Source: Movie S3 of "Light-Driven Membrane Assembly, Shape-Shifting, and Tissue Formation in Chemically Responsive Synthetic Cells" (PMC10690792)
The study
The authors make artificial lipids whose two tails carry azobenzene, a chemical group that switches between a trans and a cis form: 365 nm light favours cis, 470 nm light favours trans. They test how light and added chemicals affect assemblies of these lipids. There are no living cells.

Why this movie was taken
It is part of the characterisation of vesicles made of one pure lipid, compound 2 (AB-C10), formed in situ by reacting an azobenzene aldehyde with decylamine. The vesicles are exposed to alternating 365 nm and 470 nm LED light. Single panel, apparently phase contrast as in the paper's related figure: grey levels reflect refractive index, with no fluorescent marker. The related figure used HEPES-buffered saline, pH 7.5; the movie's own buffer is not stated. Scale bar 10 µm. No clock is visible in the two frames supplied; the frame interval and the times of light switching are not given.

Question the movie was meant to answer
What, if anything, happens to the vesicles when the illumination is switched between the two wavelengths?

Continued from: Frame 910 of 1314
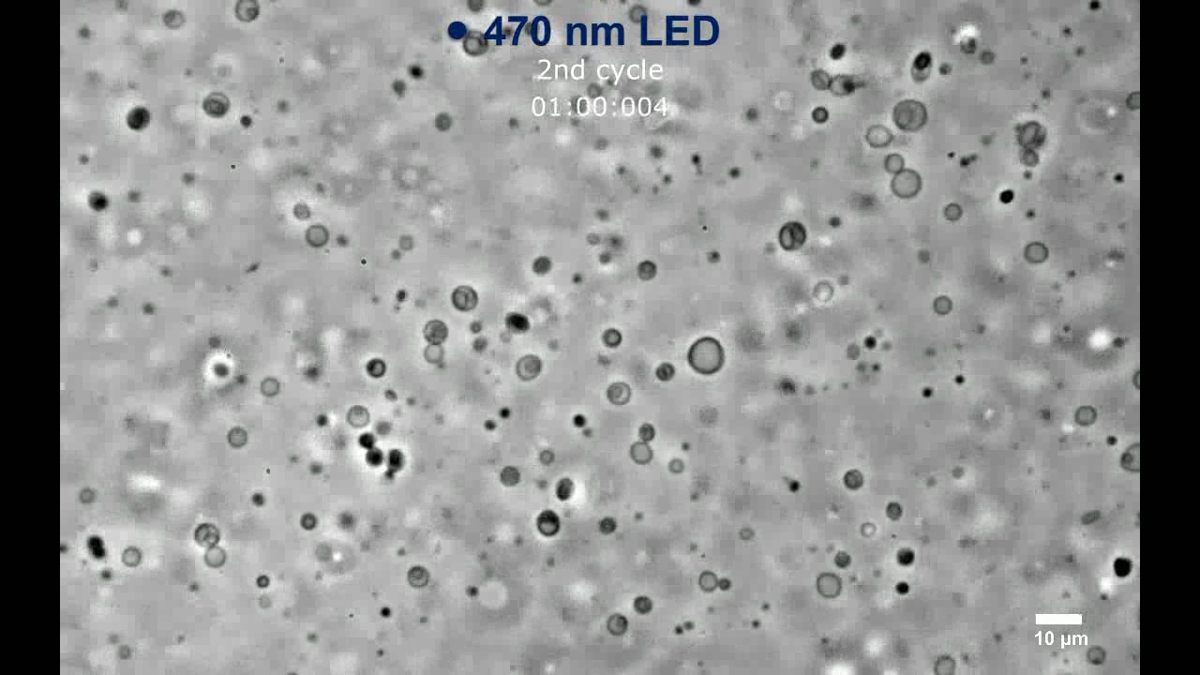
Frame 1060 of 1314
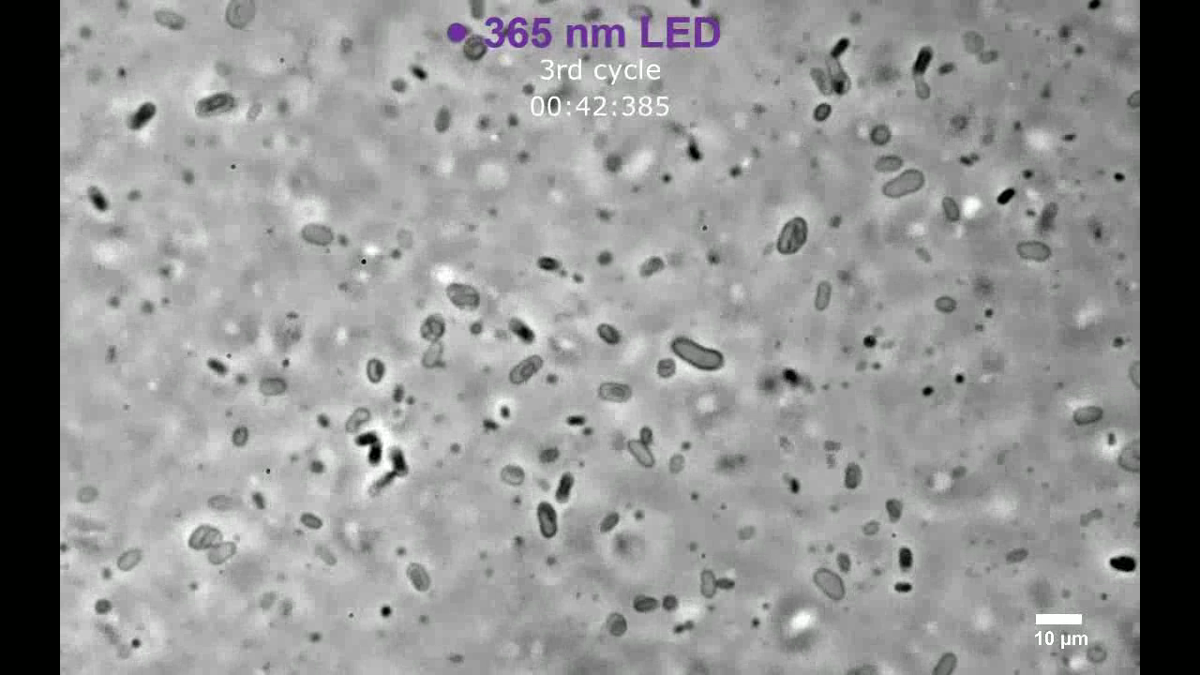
The AB-C10 vesicles elongate for a third time under 365 nm light, so two full cycles have not measurably worn out the response. They are still round at 0.3 s, mostly elongated by 9.3 s, and stay so to 42 s. The largest again reaches about 12.5 by 5 µm, implying a similar area-to-volume ratio each time. This fits trans-to-cis switching in intact lipids, with little photodamage, imine loss or leakage, though small losses would be missed.

A thin-walled vesicle carrying a dark inner body shows the same response. It is roughly 8 µm across and nearly round just before this exposure, becomes oval within a few seconds, and then narrows to a tilted, elongated form. The recording skips after the previous 470 nm exposure, so its last step to that round state is not seen.

Not every vesicle becomes a simple rod. One thin-walled vesicle beside the dense cluster carries a small side lobe at 10 s, is cup-like at 18 s and two-lobed by 26 s. Folding inward and pinching are both ways to use surplus area, and turning may switch between views of one curled shape.

Clustered dense bodies become rods again, and one dense body with a pale lobe stretches to about 12 µm, as in the first exposure, so its lobe is a lasting part that extends with the light. One touching vesicle becomes pear-shaped against its partner; no clear fusion occurs.

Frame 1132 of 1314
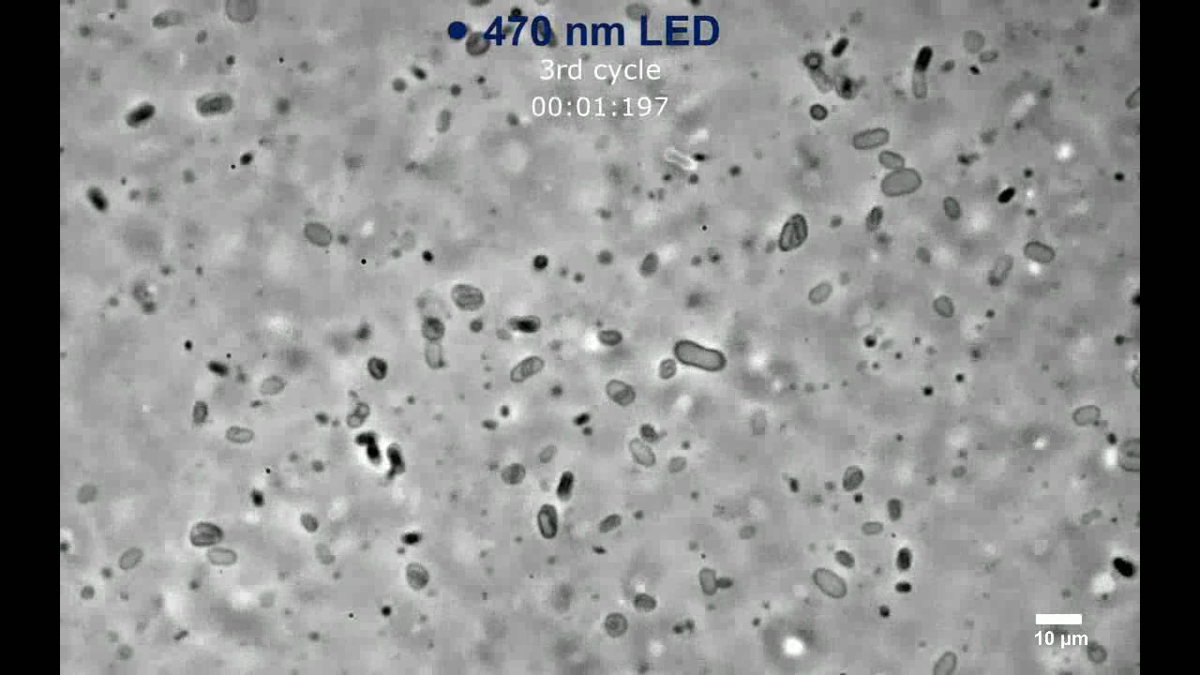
The AB-C10 vesicles keep their surplus area for the rest of the third 365 nm exposure, through an unlabelled moment, and 1.2 s into 470 nm light. The largest remains about 12.5 by 5 µm, changing from bent to a straighter, slightly waisted capsule. This again fits a cis-rich balance in a floppy, fluctuating membrane. If both LEDs were off between exposures, the elongated state did not need continuous 365 nm light.

A few small vesicles look plumper under 470 nm light, and one waisted vesicle is now a broad oval. That may be the first trans recovery, but rotation could do the same this early.

The vesicle beside the dense cluster moves between a cup with an inward fold and two lobes joined at a narrow waist, so its surplus area is stored by folding or by an incomplete bud, seen from changing angles. The dark-bodied vesicle remains an elongated, tilted form with part of its wall out of focus. The dense body keeps its pale lobe extended throughout, as an attached part of the same vesicle. The pear-shaped vesicle still touches its partner, consistent with adhesion without visible fusion.

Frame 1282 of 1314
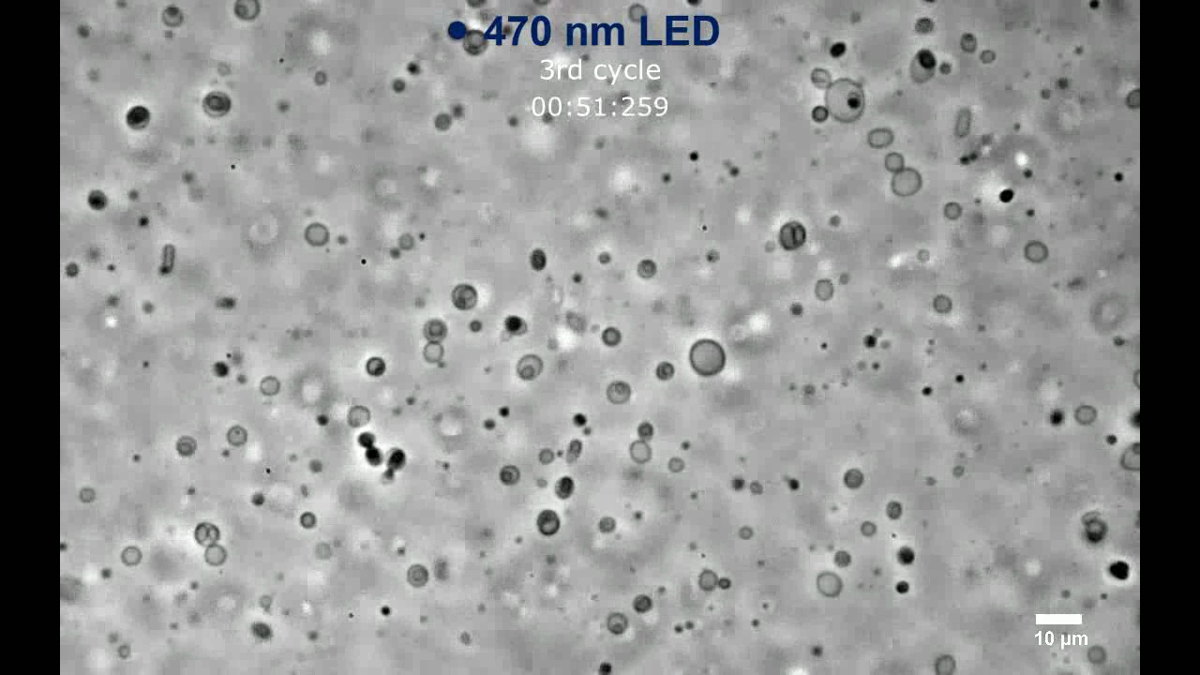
The AB-C10 vesicles shed their excess area under 470 nm light for a third time, so both directions of the response survive three cycles. Many small vesicles are round by about 18 s. The largest is a stubby capsule then, almost round at 26 s, and stays a sphere near 8 µm across from 34 to 51 s, again consistent with trans recovery in intact, well-sealed membranes. The two-lobed vesicle beside the dense cluster also becomes one circle, so no bud was released, and the pear-shaped vesicle rounds but stays separate from its partner.

The thin-walled vesicle with a dark inner body is among the last to round. It is tilted, with part of its wall out of focus, until about 38 s, when it comes into view as a capsule roughly 12 by 5 µm. It then shortens to an oval by about 49 s and is nearly a sphere, close to 9 µm across, by 51 s. It was thin-walled and nearly round before this cycle too, so this is the ordinary reversible response of a large vesicle, and no new compartment needs to form. A large surplus of area to lose may explain the delay.

The pale lobe on a dense body also draws in, becoming shorter and broader. A few narrow vesicles remain elongated.

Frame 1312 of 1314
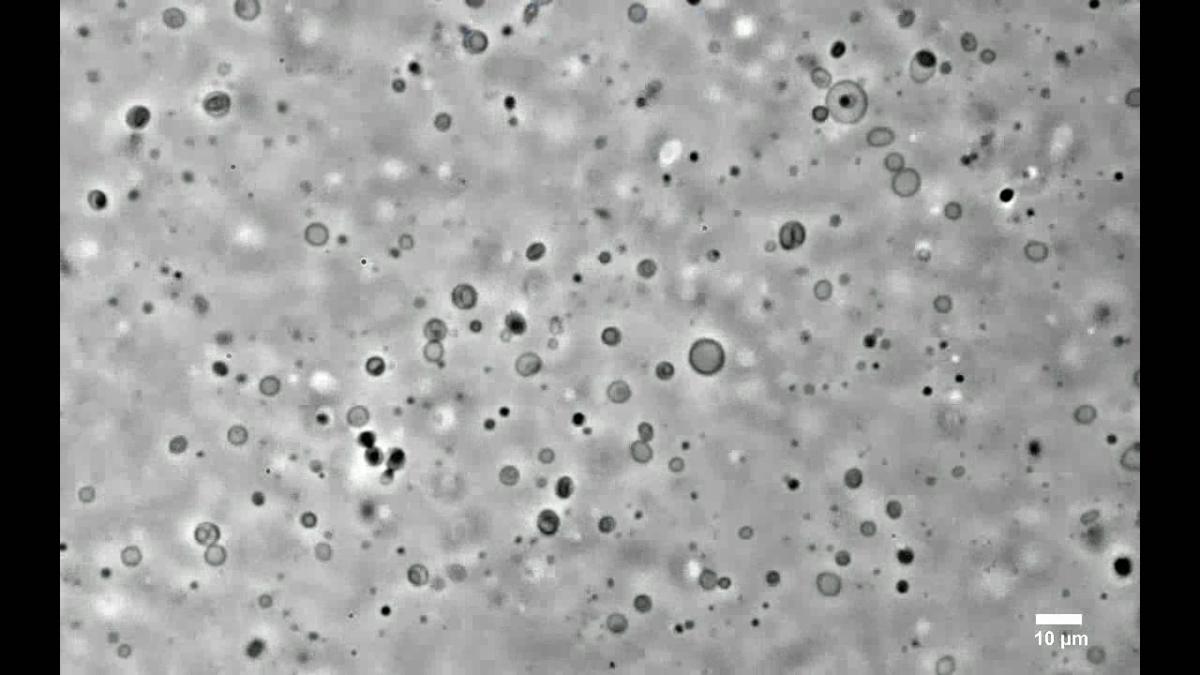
The AB-C10 membranes have settled into their compact state and barely change from 51 to 59 s of the third 470 nm exposure or in the current, unlabelled moment. The largest vesicle stays a sphere near 8 µm across. Most thin-walled neighbours stay round, as expected of a trans-rich balance in sealed membranes. Opposite responses to the two wavelengths, repeated over three cycles, favour photoswitching over simple heating, although isomer content is not measured here.

The vesicle with the dark inner body stays a thin-walled sphere near 9 µm, so it too has returned to the round form it had before this cycle. Its dark body shifts from near the wall towards the centre, suggesting a mobile inclusion inside a fluid lumen, though it could lie above or below the vesicle. A nearby dense vesicle keeps its pale lobe as a short, broad cap; that lobe was there from the start, stretches under 365 nm light and draws in under 470 nm light. Reversibility therefore extends to at least some dense, probably multilamellar vesicles, though not all become spheres. A few ovals persist, and touching vesicles still show no clear fusion.

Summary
AB-C10 vesicles store light-driven shape change as membrane area around a nearly fixed, probably osmotically held volume. Before the first labelled exposure (frame 118) most are round. In each of three cycles, 365 nm light turns most into capsules within about 5 to 15 s. Mid-sized vesicles behave as rods of unchanged volume with roughly 5 to 10% extra area. The largest goes from about 8 µm across to about 12.5 by 5 µm, becoming a capsule by about 5, 8 and 10 s. As a rod that shape would hold only about 70% of its volume, so it is probably flattened along the viewing axis, still with about 10% extra area; reversible water loss is not excluded. Elongated shapes persist to about 60 s, bending, waisting and sometimes folding into cups, and through unlabelled moments before the next exposure. Under 470 nm light many small vesicles round by about 18 to 27 s, and the largest by 37, 36 and about 34 s (almost round at 26 s in the third cycle).

The likely cause is that cis tails expand the membrane and trans recovery tightens it. Isomer content is inferred, not measured. Many dense, probably multilamellar bodies elongate too but recover less uniformly; one repeatedly extends and withdraws a pale lobe.

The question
Switching wavelength reversibly changes vesicle shape: most elongate under 365 nm light and most thin-walled ones round up under 470 nm light. The movie answers this clearly. The spheres of frame 118 become capsules by frame 229, spheres again by frame 442, capsules in 727, spheres by 910, capsules in 1060 and spheres in 1282 and 1312. The largest vesicle recovers its diameter each time, and no widespread bursting or clear fusion is seen.

The mechanism is answered only partly. Opposite, repeatable responses favour photoswitching over simple heating, but isomers, true membrane area, leakage and water flow were not measured. A few vesicles do not round fully, and there is no unilluminated or non-switching lipid control here.

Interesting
1. The largest vesicle first stretches slightly like a constant-volume rod, then snaps within a few seconds into a form too thin for one. A smaller thin-walled neighbour looks by turns like a rod and a broad oval with an inner edge. Some vesicles probably jump to flattened or cup shapes. In a companion movie of the study, vesicles widen as circles under 365 nm light, as such a shape seen face-on would. Confidence is moderate. Confocal stacks with a membrane dye would measure depth, area and volume together.

2. Rounding looks slower than elongation, but much of this is geometry: near a sphere a small surplus already shows. Estimated as excess area, gain and loss are similar, with half-times of about 7 to 9 s and 5 to 8 s, so the shapes alone do not show slower blue-light switching. The estimate treats vesicles as ellipsoids. Varying each LED's intensity while measuring absorbance and shape would separate photochemistry from shape.

3. Surplus area becomes bending capsules, cups and two-lobed forms, with no bud clearly released, and one dense body's lobe grows under 365 nm light from about 7.5 to 12 µm in total length and draws back under 470 nm light. Vesicles of pure azobenzene phosphatidylcholine instead bud outward under 365 nm light and take the buds back (PMC10625111). Nearly equal leaflet expansion may give little drive to bud here. I am fairly sure of the shapes and unsure of the reason. Asymmetric lipid insertion or osmotic deflation would test it.

